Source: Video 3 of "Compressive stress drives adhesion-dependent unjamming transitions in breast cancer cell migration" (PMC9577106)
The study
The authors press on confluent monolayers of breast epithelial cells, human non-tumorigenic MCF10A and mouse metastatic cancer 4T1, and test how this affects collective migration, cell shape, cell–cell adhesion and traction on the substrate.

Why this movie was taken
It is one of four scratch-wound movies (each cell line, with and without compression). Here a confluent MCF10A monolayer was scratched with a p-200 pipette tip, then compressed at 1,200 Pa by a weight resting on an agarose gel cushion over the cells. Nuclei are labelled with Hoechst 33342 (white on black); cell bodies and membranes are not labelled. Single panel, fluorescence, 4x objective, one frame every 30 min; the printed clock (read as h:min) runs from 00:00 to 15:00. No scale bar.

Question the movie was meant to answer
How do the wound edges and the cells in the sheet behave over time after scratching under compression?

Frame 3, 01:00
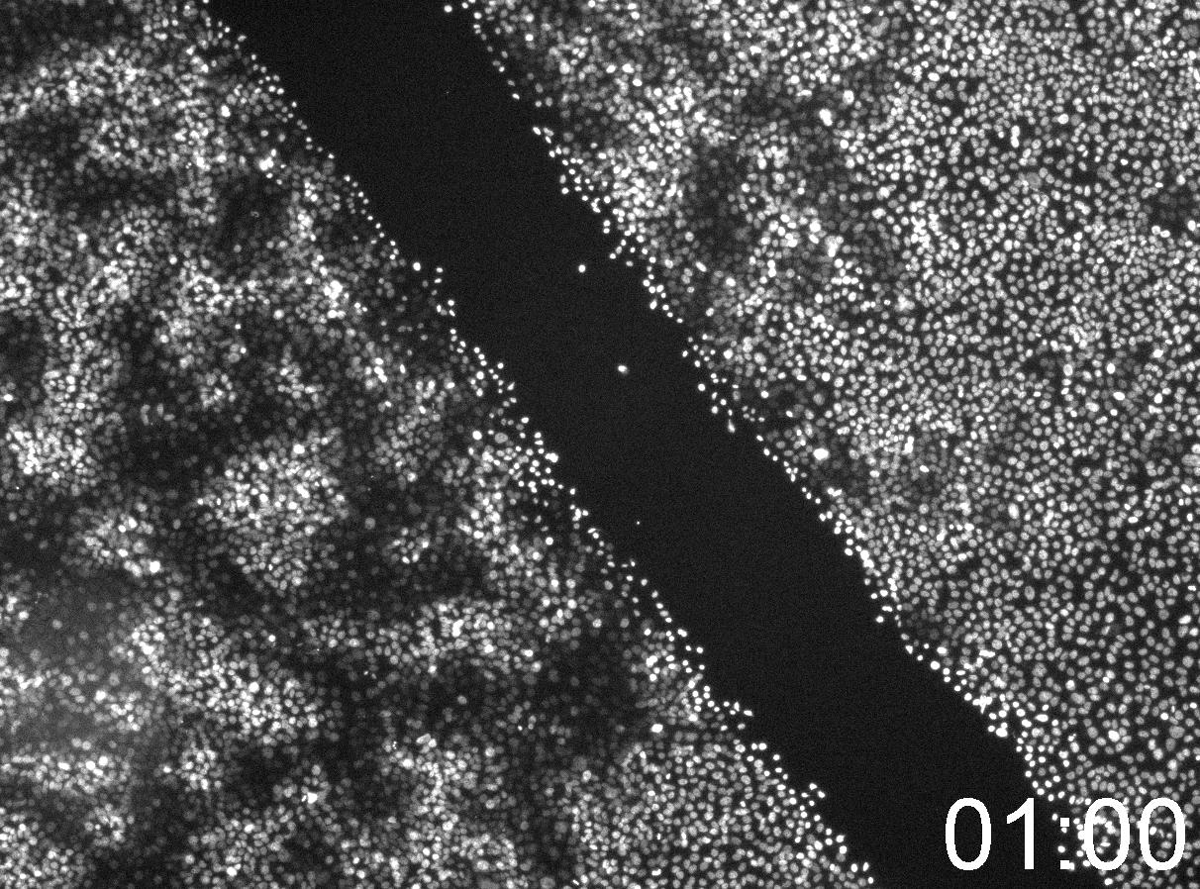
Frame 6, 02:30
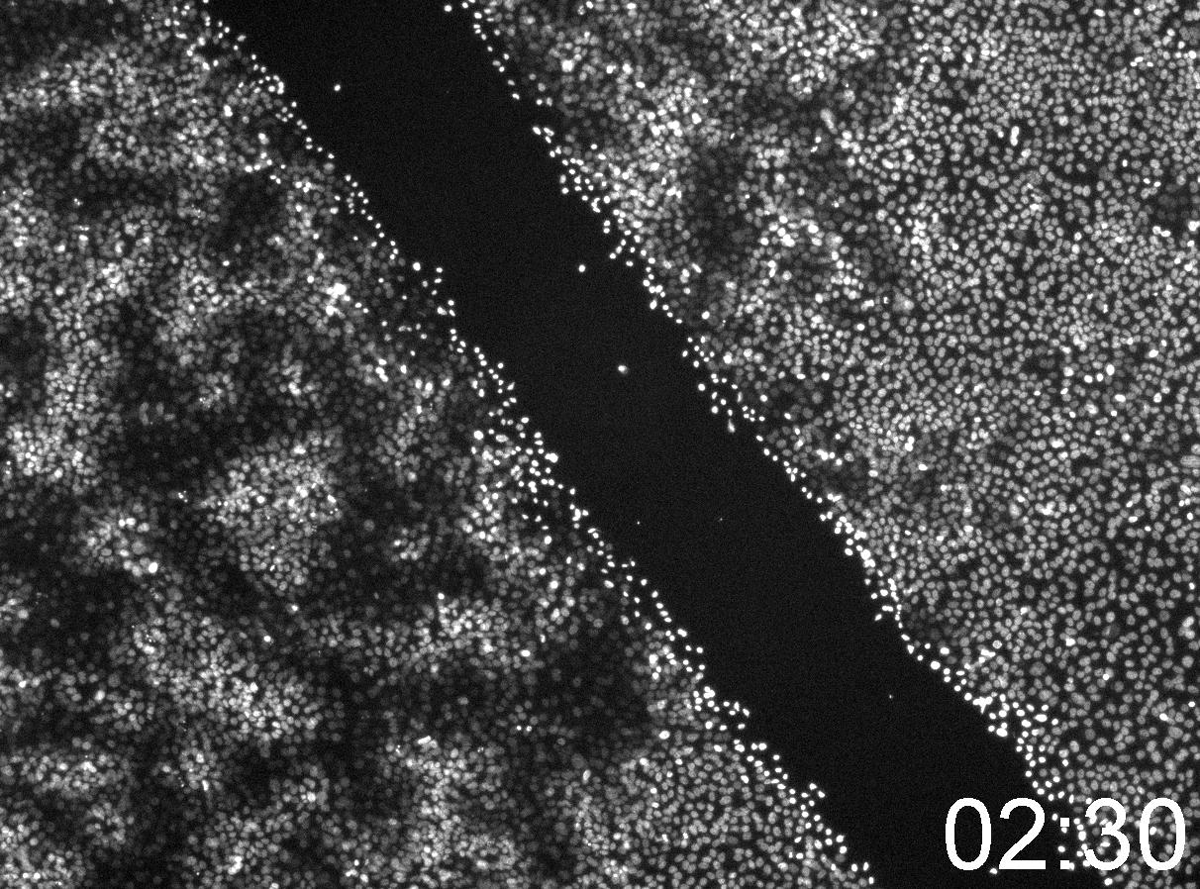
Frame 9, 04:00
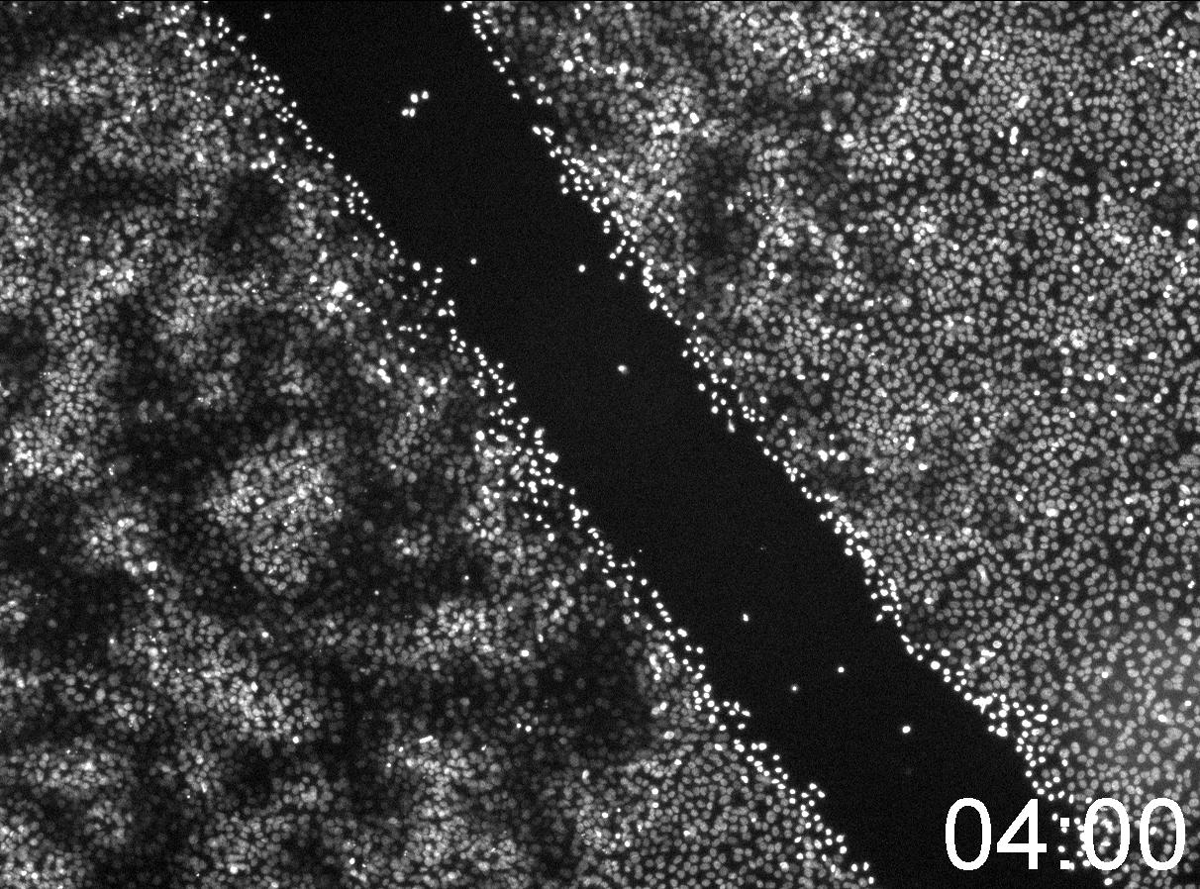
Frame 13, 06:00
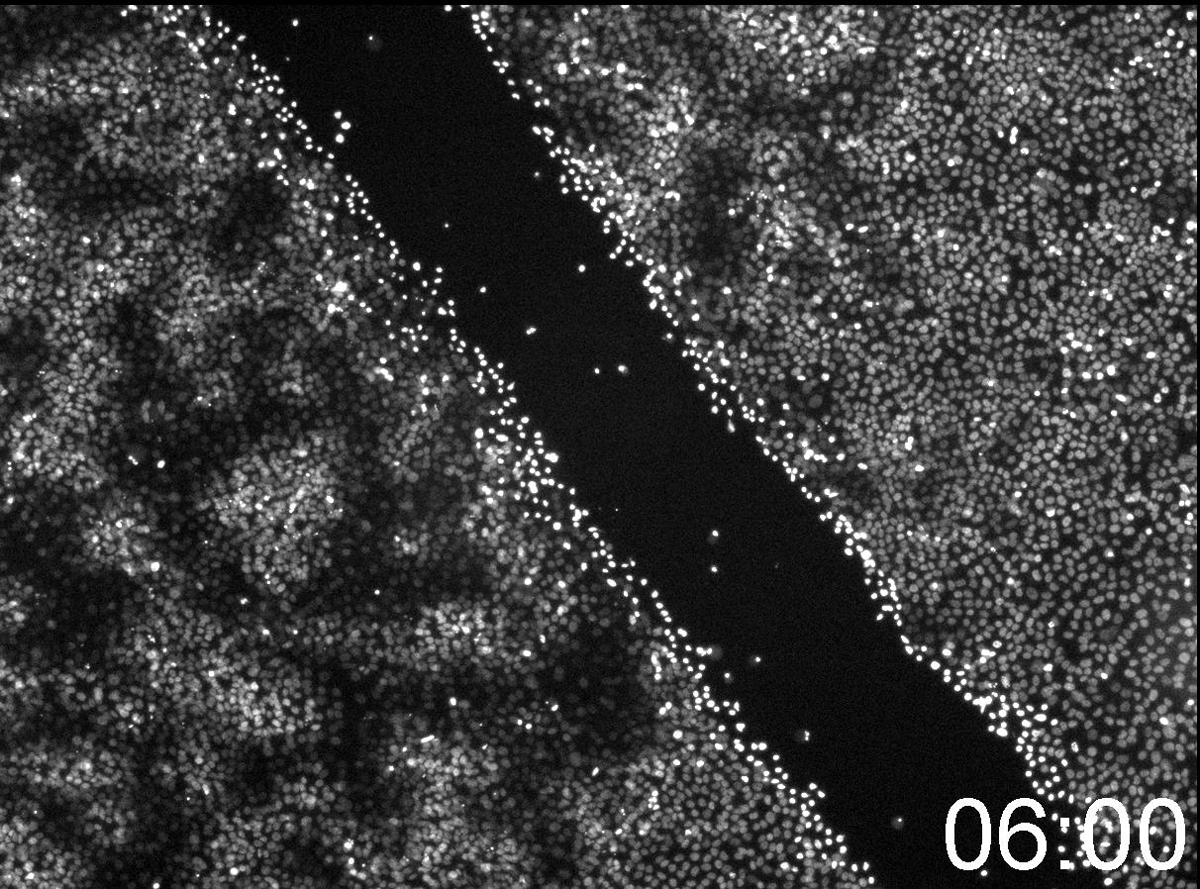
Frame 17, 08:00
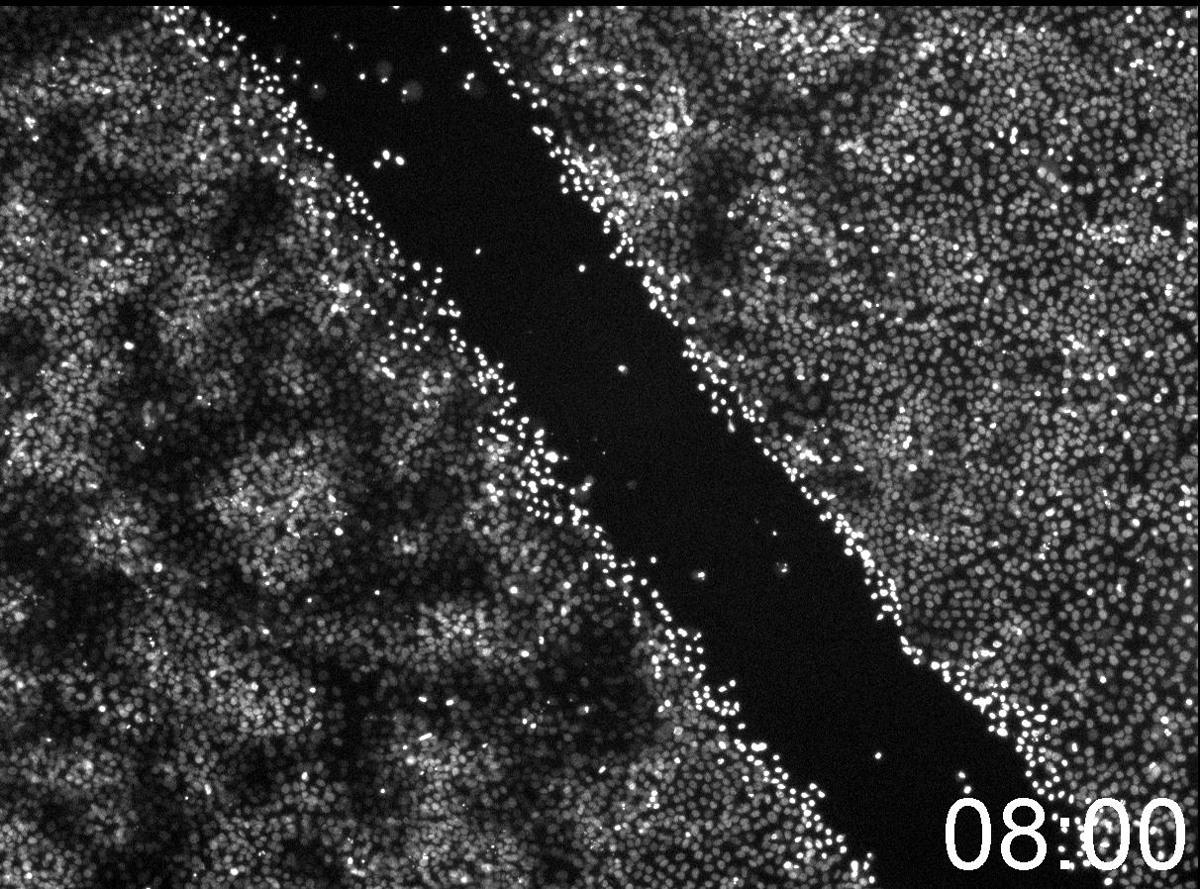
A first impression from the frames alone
Nuclei are nearly as still as in a fixed sheet, which is more than blocked wound closure. Seen: from 01:00 to 15:00 interior nuclei keep the same neighbours, and the notes measured shifts typically below a tenth of a nuclear diameter per two hours. There is no swirl, drift toward the gap or visible rearrangement. Established: even jammed living epithelia usually show local nuclear fluctuation, because actomyosin, division and extrusion keep moving cells. Inference: the loss of fluctuation points to a deeper state than weaker leader cells. Candidates are cortical locking by the gel, loss of contractile activity, ATP, oxygen or nutrient shortage under the gel, or injury. Most nuclei stay oval and dim, so gross nuclear breakdown is not general. The notes say compressed 4T1 cells close their wound, so the setup does not stop every cell type.

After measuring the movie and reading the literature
Pressed sheet still creeps behind motionless wound rim
In one movie of a pressed breast-cell sheet the interior is not frozen, because its nuclei keep shifting and creep slowly towards the wound, while a narrow rim of small, bright nuclei along both wound edges hardly moves for 14 hours; whether those rim cells are dead, and whether they block healing, was not tested.

Three things could not be tested: whether the rim cells are dead, whether they hinder closure, and whether the pattern repeats. There is one compressed MCF10A field, and no viability dye or unloading.

The first reader saw a compressed sheet as still as a fixed one. Tracking splits that picture in two.

The interior moves. Nuclei shifted a median 1.4 px in 2 h, about a sixth of a diameter, and 4-10 px over 14 h beyond 36 px from the gap, among those that could be followed. Displacement relative to neighbours kept growing with time, whereas two debris spots in the gap moved under 0.3 px in 14 h. Single half-hour steps are partly noise; the growth is not. The sheet creeps toward the gap on both sides, fastest 50-100 px behind the margin. It is slow, slows further with time, and keeps most of its neighbours, so the reader was right about slowness. Compressed 4T1 far from the gap is similarly slow.

The margin is motionless. Of 143 outermost nuclei, 115 were followed for 14 h and 81 ended within one pixel of their start; 34 did not. They are small and mostly saturated. Equally bright nuclei further in move about twenty times more. Mobility rises gradually over the next 20-30 px.

The likeliest reading is a live, crowded sheet behind a rim of injured cells. Uncompressed MCF10A starts with a similar row of small bright nuclei, replaced by normal-sized ones by frame 6. But that comparison is imperfect: the control's rim zone already moves 4.7 px in the first 2 h, its nuclei are less saturated, and they were not traced one by one. The compressed rim does not widen. Living margin cells pinned by the gel therefore remain possible. Failed closure may need no barrier at all, since the paper reports halved leading-edge traction.

The paper calls these cells nearly immobile and plots low velocities, so the slowness is reported. The rim-interior split was not found in the passages and figures opened (Figs 1 and 5, supplement text). Creep in arrested-looking epithelia is known (PMC13127560). The founding compression paper could not be opened.

Separately, the movie's first two frames are late images: they match frame 31, not frame 3, and fit the end of the fading series. The published '0 h' panel resembles frame 3. Anyone measuring closure from the video's 00:00 would be misled.

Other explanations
1. Whole sheet fixed-like through lack of ATP or oxygen, or injury (first reader). For: little closure; relative MSD at 2 h falls from 3.5 px² (frames 3-17) to 1.6 px² (frames 17-31), a check, which would fit a gradual energy deficit. Against: MSD growth and gapward creep; Methods say the gel passes nutrients and oxygen. Fixed-like 0.05; milder deficit not excluded.
2. Living margin cells pinned by the gel or its edge, nuclei compact from pressure. For: the paper's Fig 2 caption reports compact nuclei under compression; the control's rim zone moves early. Against: debris-level stillness for 14 h; small bright nuclei already at the unloaded margin. 0.3.
3. Ordinary jammed creep and weaker traction explain the failed closure, with the rim incidental. For: leading-edge traction falls 48.9% at 1,200 Pa; slow far from the rim. 0.6, compatible with a dead rim.
4. Bright nuclei only look stiller. Against: bright interior nuclei move about 20 times more. 0.03.
5. Interior motion is noise or stage drift. Against: MSD growth, debris, shift test. 0.03.

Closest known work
PMC9577106 (source, opened): same movie, reports near-immobility and reduced leading-edge traction. What is left as new is the split between a motionless rim of small bright nuclei and a creeping interior, plus the misplaced first two frames. PMC13127560 (opened, passages): dense epithelia that look arrested still creep with no caging plateau, so the interior behaviour is of a known kind; no load, wound or rim there. PMC12077316 (opened, passages): similar 2D compression on MDA-MB-231 with unchanged viability up to 1,546 Pa; other cell line, no margin analysis in the passages read. PMC8722159 (abstract only): compression enhances invasion. Tse et al. 2012, the origin of the device, could not be opened and may already describe MCF10A margins or death under load. Searches on dead wound rims found nothing matching.

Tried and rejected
Whole-field phase correlation replaced by nuclear tracking. Fixed-like interior rejected. Single-frame steps not used as proof, since noise can supply much of them. Brightness as the cause of stillness rejected. Widening of the rim over time looked for and not found. Neighbour exchange kept only as weak evidence, because 5% of pairs are lost in one frame. Frames 1-2 excluded as misplaced. Limits: the 5 px link limit truncates fast motion; at 0-60 px from the gap in uncompressed MCF10A only 33-56% of nuclei were kept per 2 h, so those shifts are approximate; distances there are from the initial gap while the edge moves. Gap area is disturbed by debris.

